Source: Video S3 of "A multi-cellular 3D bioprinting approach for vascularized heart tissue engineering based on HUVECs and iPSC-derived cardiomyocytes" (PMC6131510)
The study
The authors differentiate mouse induced pluripotent stem cells into cardiomyocytes, embed them in PEG-fibrinogen/alginate-based hydrogel, either cast as a bulk block or bioprinted as fibres, and compare how the cells behave in the two formats.

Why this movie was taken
It is the bulk (cast, non-printed) construct of a pair; a companion movie shows a bioprinted construct. By the supplementary methods, constructs at day 14 of culture were loaded for 1 h with Fluo4-AM, a calcium-sensitive dye (green, brighter when calcium rises), then washed and kept in Tyrode's solution, to monitor contraction capability. Single green panel, one field. The movie's match to the bulk construct rests on file order and the supplementary list; no label in the frames confirms it. No clock is printed and the frame interval is not stated. The scale bar reads 100 pixel, with no conversion to micrometres. Whether the focal plane was held fixed is not stated.

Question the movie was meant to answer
Do the cells in the bulk construct show any change in green signal, shape or position over time, and if so where and in what pattern?

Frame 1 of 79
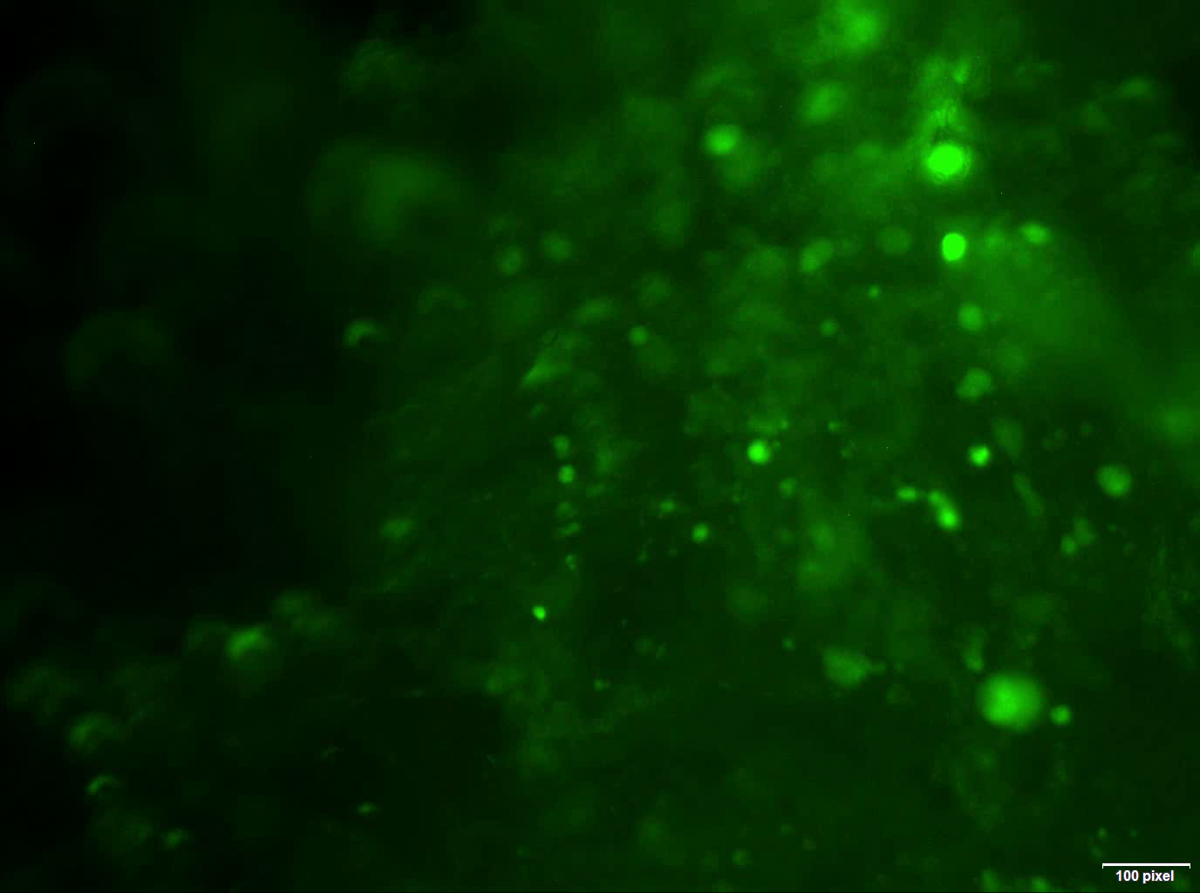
Mouse iPSC-derived cardiomyocytes sit in a PEG-fibrinogen/alginate gel, here probably the cast bulk block, after 14 days of culture. Cardiomyocytes beat when membrane depolarisation opens L-type calcium channels. The calcium that enters triggers a larger release from the sarcoplasmic reticulum through ryanodine receptors, and the rise engages the myofilaments until SERCA and the sodium-calcium exchanger clear it. Where gap junctions join the cells, excitation spreads and neighbours contract together. Fluo-4, trapped in cells whose esterases cleave its AM ester, should brighten with each transient, so the movie tests whether cells flash or shorten, and whether they do so alone or in concert.

At the start, the cells form no visible continuous muscle sheet. Most labelled bodies are round and separate, spread through the gel's depth so that many are blurred. A few are elongated or touching, such as the short chain at the lower edge of the close-up, and could be coupled. Rounding suggests that many cells have spread little in the matrix, though some bodies may be clusters or debris. The brightest few may hold high calcium, perhaps because they are injured, but uneven dye loading or thickness would look the same. One frame cannot show whether any cell is beating.

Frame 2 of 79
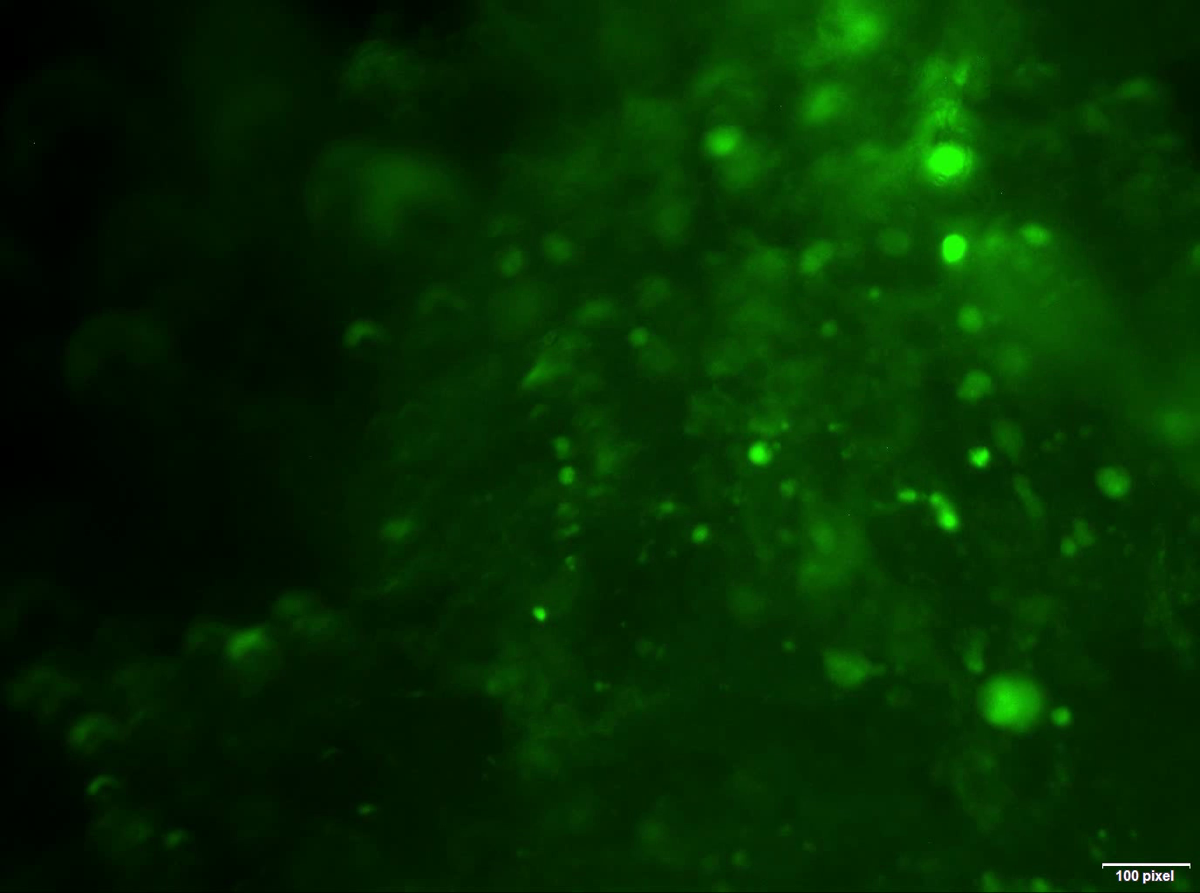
The cell-rich tissue is relaxing, so the movie seems to open late in a beat. Its diffuse Fluo-4 signal falls by about 3–4% in this single step, while the lower bright round cell, the short chain and their neighbours slide together, away from the uppermost bright cell, by about one-twentieth of a cell diameter. Calcium falling as the gel lets go is what one expects when SERCA and the sodium-calcium exchanger clear the cytosol and the myofilaments release. The sparse edge keeps its signal.

The resolved cells keep their outlines and none clearly dims on its own, so the changing signal comes from the haze of out-of-focus cells around them. The resolved cells are probably carried by the gel. One step of dimming and movement could also be drift with a change in depth. A beat should reverse and repeat, with brightening as the gel is pulled back.

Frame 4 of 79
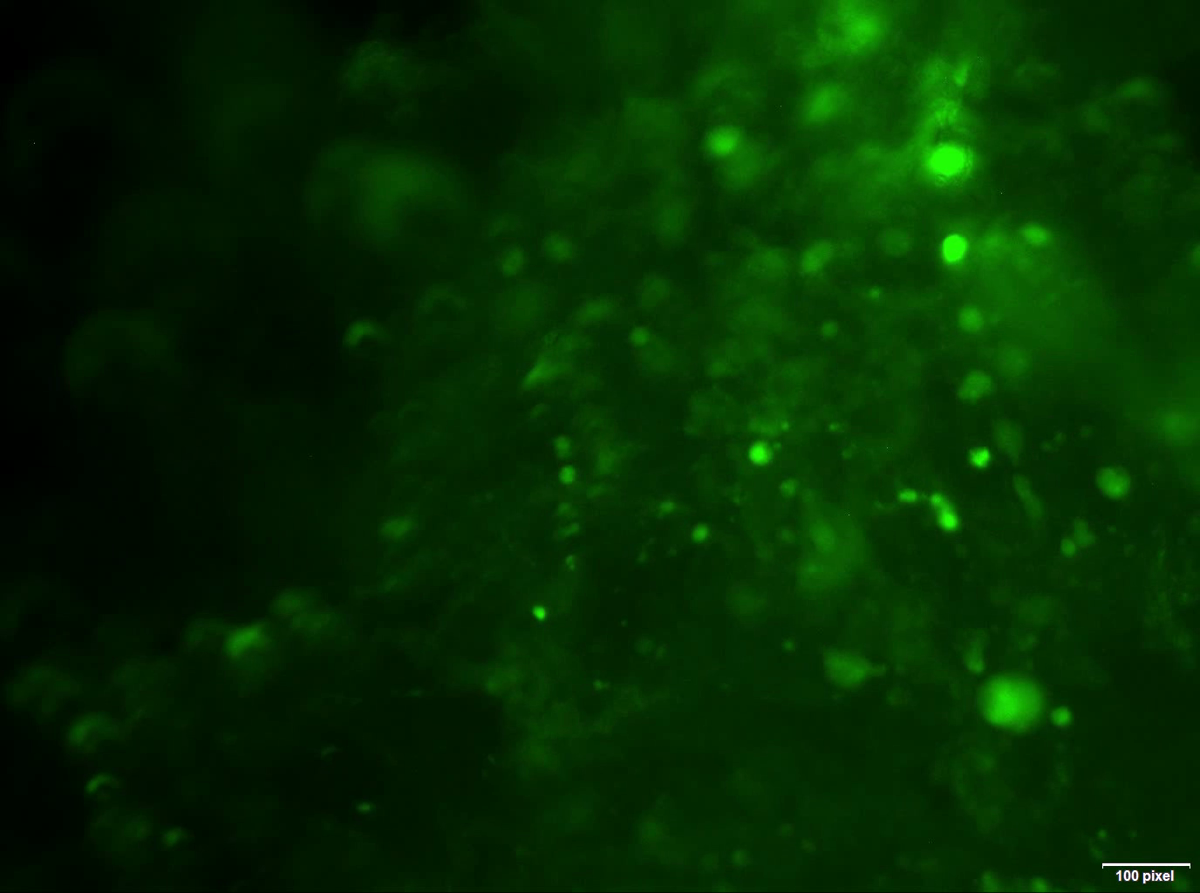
Cardiomyocytes at the sparse edge beat, while the cell-rich region stays relaxed. Fluo-4 in the dim gel beside the edge clump rises by about a quarter in one step, and the clump moves toward that flashing gel by nearly a tenth of a cell diameter. A calcium rise and a pull arriving together, in the same place, are what excitation–contraction coupling would produce.

The cell-rich haze meanwhile keeps fading slightly, and the two bright round cells and the large rounded body hardly move. Stage drift or lamp flicker would act on the whole field, so this opposite behaviour points to a local event in living tissue. The flash is diffuse and cannot be assigned to a resolved body. Its source is probably a group of cells out of focus, with the clump either part of the group or towed through the gel. The two regions are probably not sharing one excitation at this moment.

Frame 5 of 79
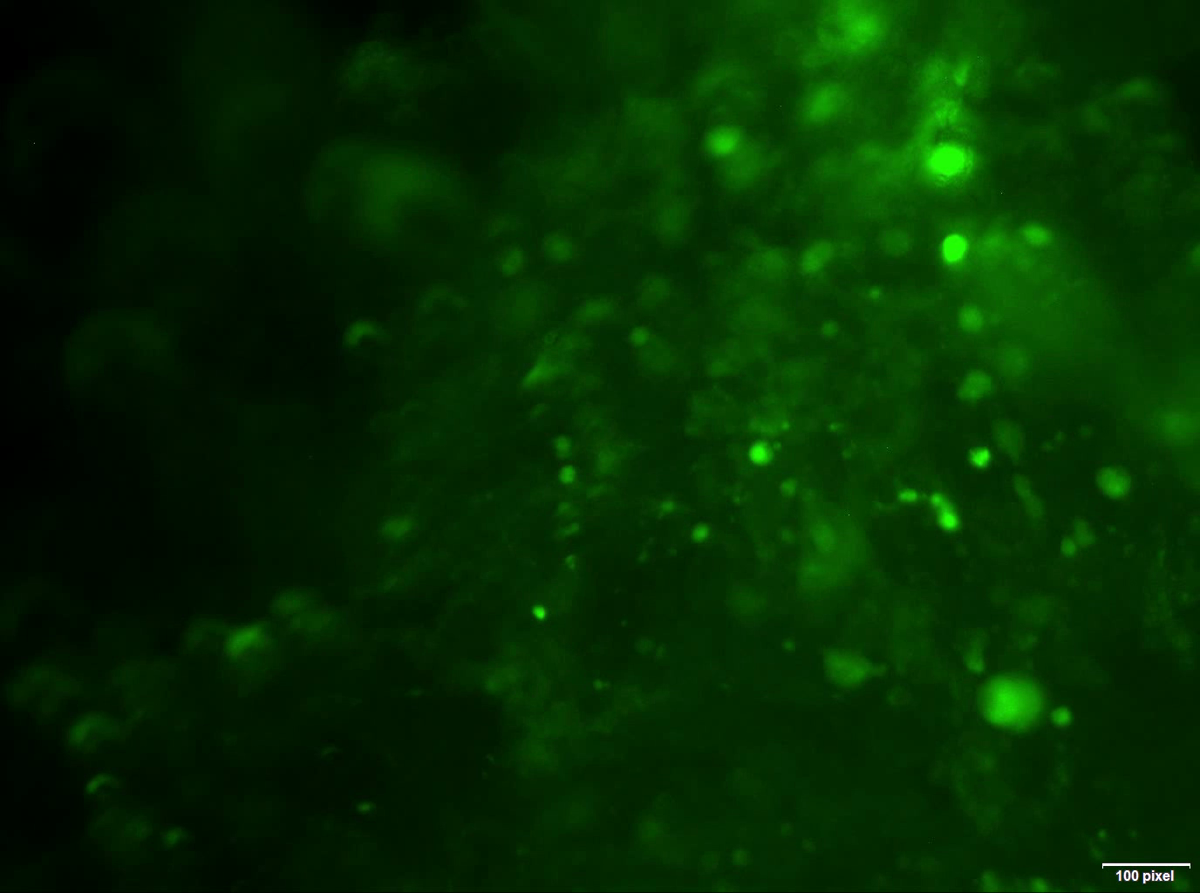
The edge cells hold their contraction while the cell-rich region remains relaxed. The dim gel beside the clump keeps its raised Fluo-4 signal, and the clump stays drawn toward it, so calcium and tension appear to be near their peak together. The bright round cells, the large rounded body and the short chain keep their outlines and stay in place.

The haze beside the bright cells gains only about 1%, too little on its own to call a calcium rise. Movement is absent, but calcium is not at rest everywhere: one part of the construct is active and the other is between beats. Such independence fits separate groups of cardiomyocytes with no effective electrical connection, although one wave travelling slowly from the edge could look the same so far.

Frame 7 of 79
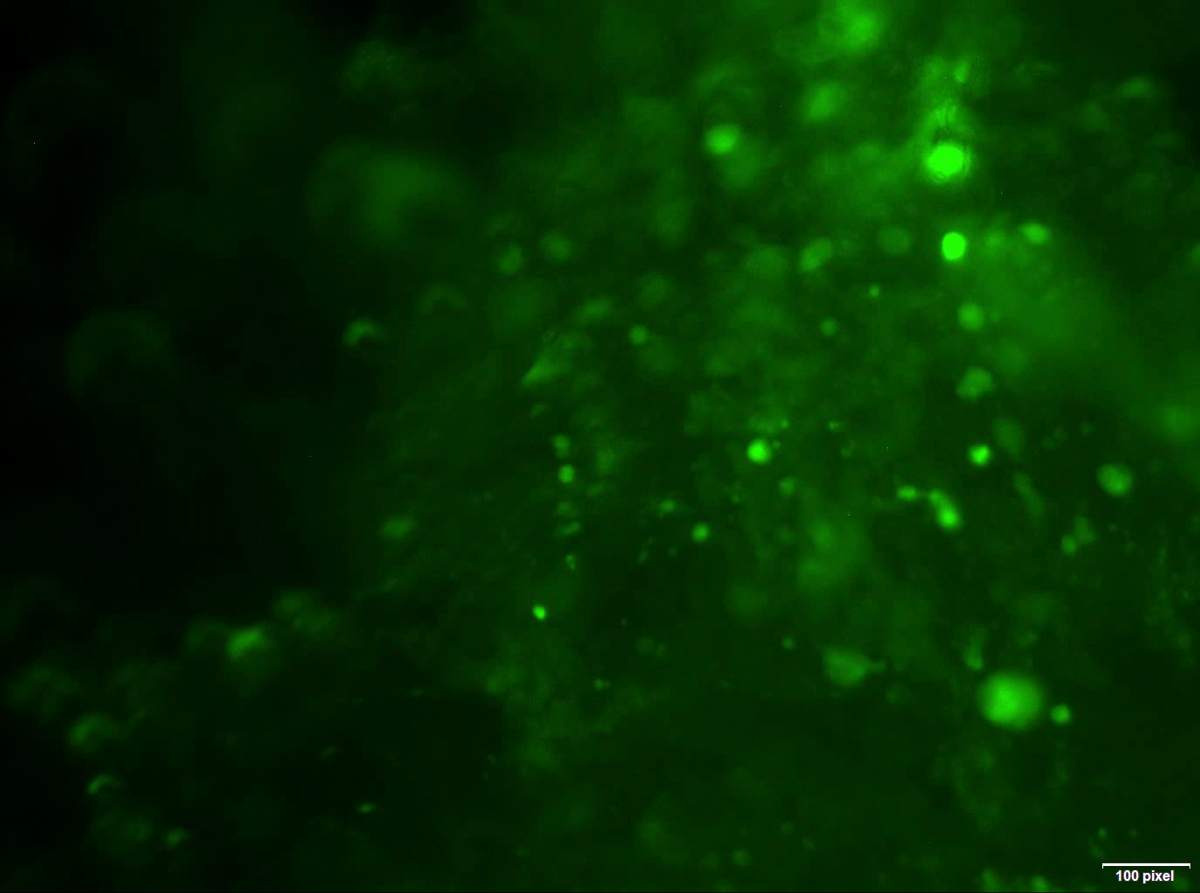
The cell-rich region now contracts with a calcium transient, just as the edge relaxes. Its diffuse Fluo-4 signal jumps by about 5–10%, mostly in the first step. The lower bright round cell and the short chain are drawn toward the uppermost bright cell by almost a tenth of a cell diameter, with the large rounded body moving less. The uppermost cell hardly moves, so the gel shortens between them. At the same time the dim gel beside the edge clump loses much of its signal and the clump slides back.

This opposite behaviour is hard to explain by stage drift, tilt or lamp flicker. It fits two groups of cardiomyocytes at different stages of their beats, about two frames apart. The rise is spread through the haze, so the active cells probably lie out of focus. The resolved rounded cells keep their shapes and need not be generating force. The chain softens as it moves, which suggests some motion in depth.

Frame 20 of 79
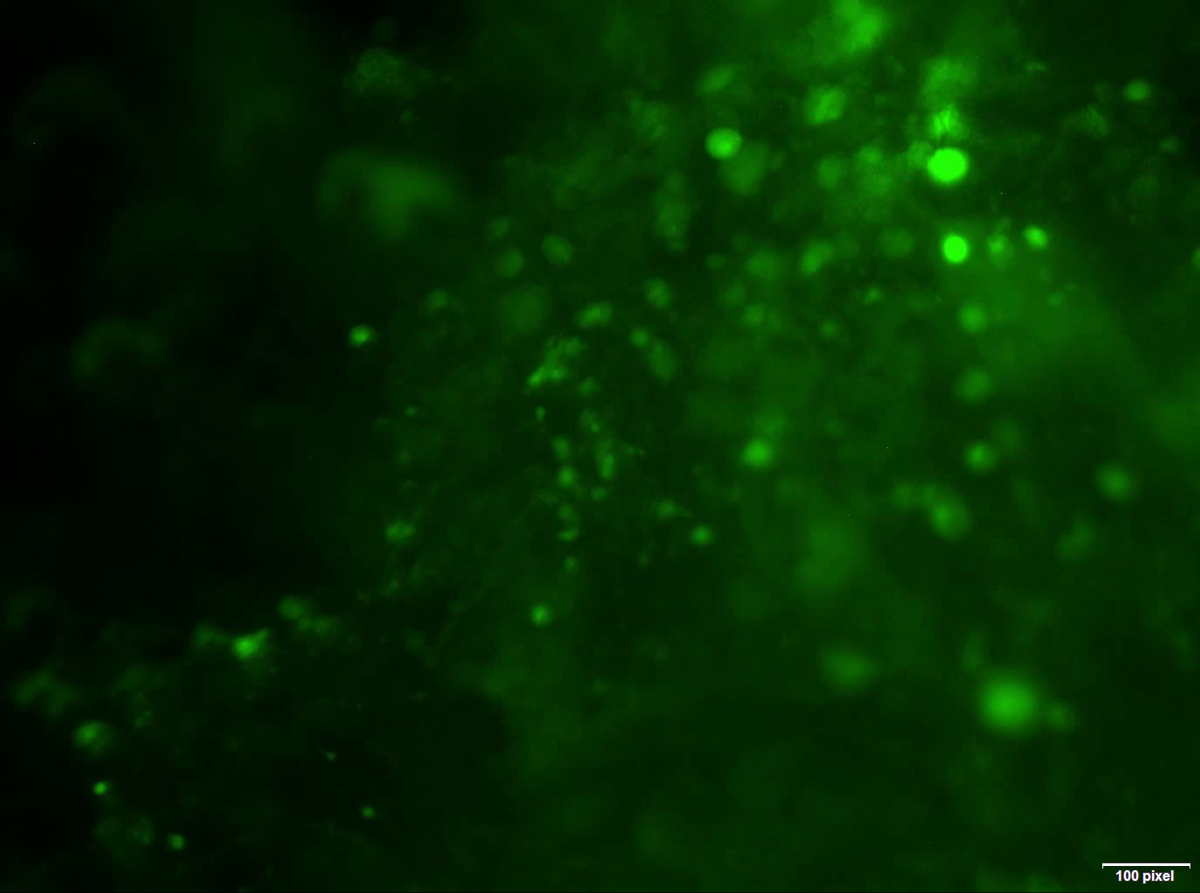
Both groups of cells keep beating, each on its own schedule. The edge gel flashes at frames 11 and 17, and its signal rises by about a quarter each time. The cell-rich region contracts around frames 13 and 19–20, again about two frames after the edge. Its cells are drawn toward the uppermost bright cell and slide back over the following two or three frames. The sharpening and softening late in the interval belong to this cycle: cells are clearer at rest and blur when pulled.

A refocus interrupts at frame 12. In one step the short chain and the large rounded body blur, bodies along the sparse edge sharpen, one crescent resolves as a compact round cell, and many bodies take up a lasting offset. That step says nothing about calcium or force. The later flash at frames 19–20 raises the cell-rich haze by about 4% and comes well after it, so the rhythm survives the change of plane. The two brightest cells are too near saturation to show modest transients.

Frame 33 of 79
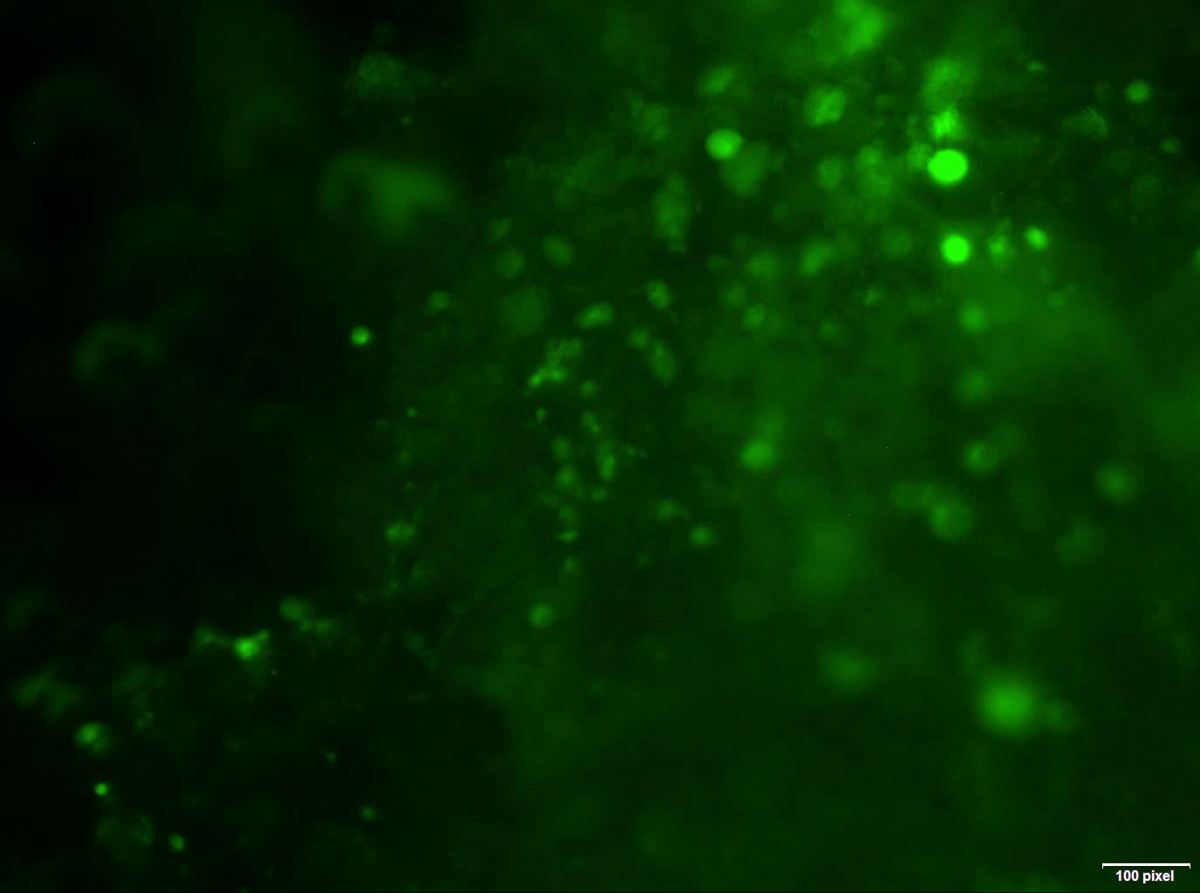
The cell-rich region relaxes at the start and then beats twice, at frames 26–27 and 32–33. Its haze brightens by about 4–5% each time, and its cells are drawn toward the uppermost bright cell by about a tenth of a cell diameter. The Fluo-4 rise starts slightly before the movement, usually by less than a frame, which is the order expected when calcium triggers the myofilaments. Relaxation and a rest of a few frames, when small bodies are clearer, separate the beats.

The edge gel flashes at frames 23 and 29, pulling its clump each time. It now leads the cell-rich beat by about three frames, compared with two earlier, because its cycle is about 6 frames and the other about 6.6. Two rates in one field rule out a single shared vibration or lamp flicker, and a fixed travelling wave cannot explain the growing lead. The construct therefore contains at least two independently paced groups of beating cells, probably without effective gap-junction coupling. Resolved cells still show no transient separable from the haze and refocusing.

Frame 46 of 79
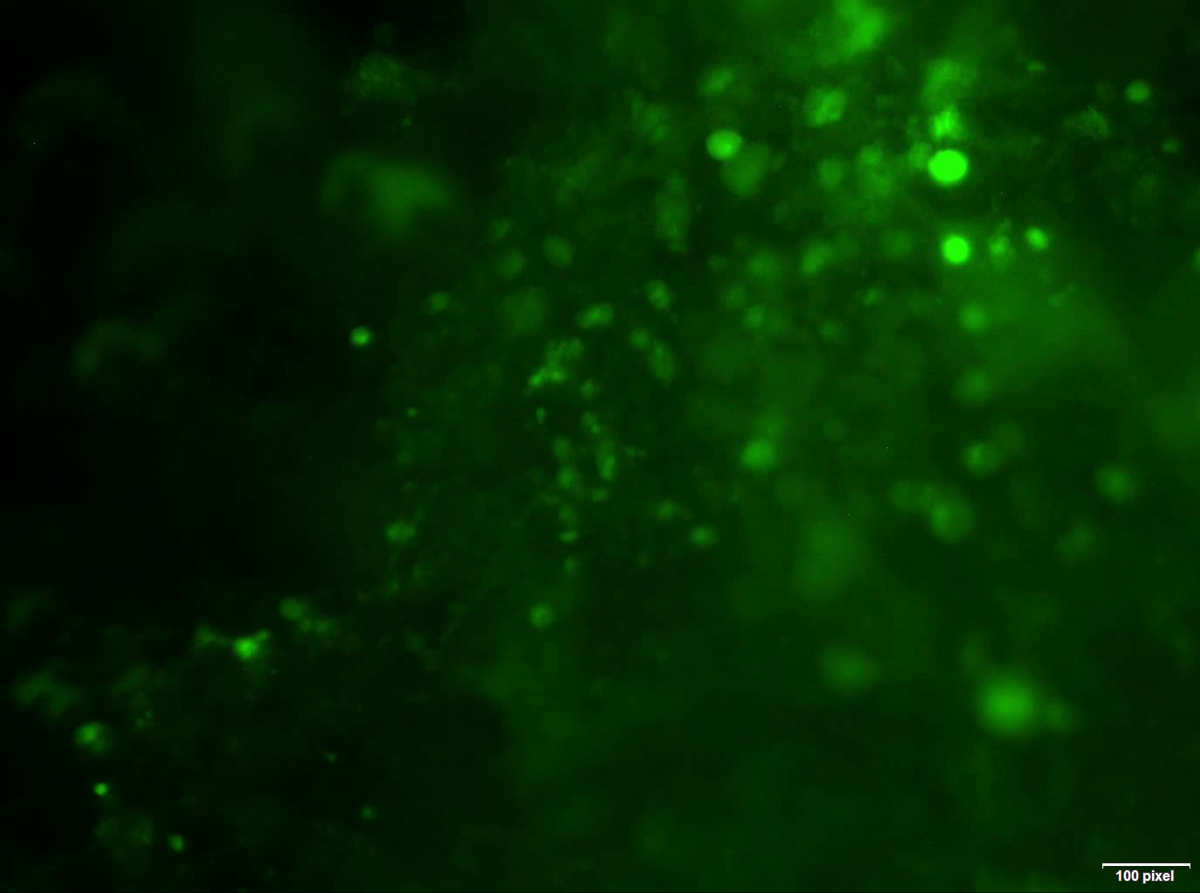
The cell-rich region contracts at frames 39–40 and again at frame 46, relaxing and resting between. Each time its diffuse Fluo-4 signal rises by about 5% and its cells are pulled toward the uppermost bright cell, which moves least. Sharpness returns when the cells slide back, so the longer, clearer phase is rest and the brief, softer one is contraction.

The sparse edge is far from still. Its gel flashes at frames 35 and 41, with signal rises of about a quarter, and its clump moves as far as the cell-rich cells do. These flashes now fall while the cell-rich region is resting or relaxing, so the two groups are well out of step. Each group's calcium rise goes with its own local pull, which supports contraction rather than an outside disturbance. The resolved rounded bodies cannot be identified as the active cells, and probably ride on the gel. Arrangement and average signal end close to where they began, so the matrix recoils elastically.

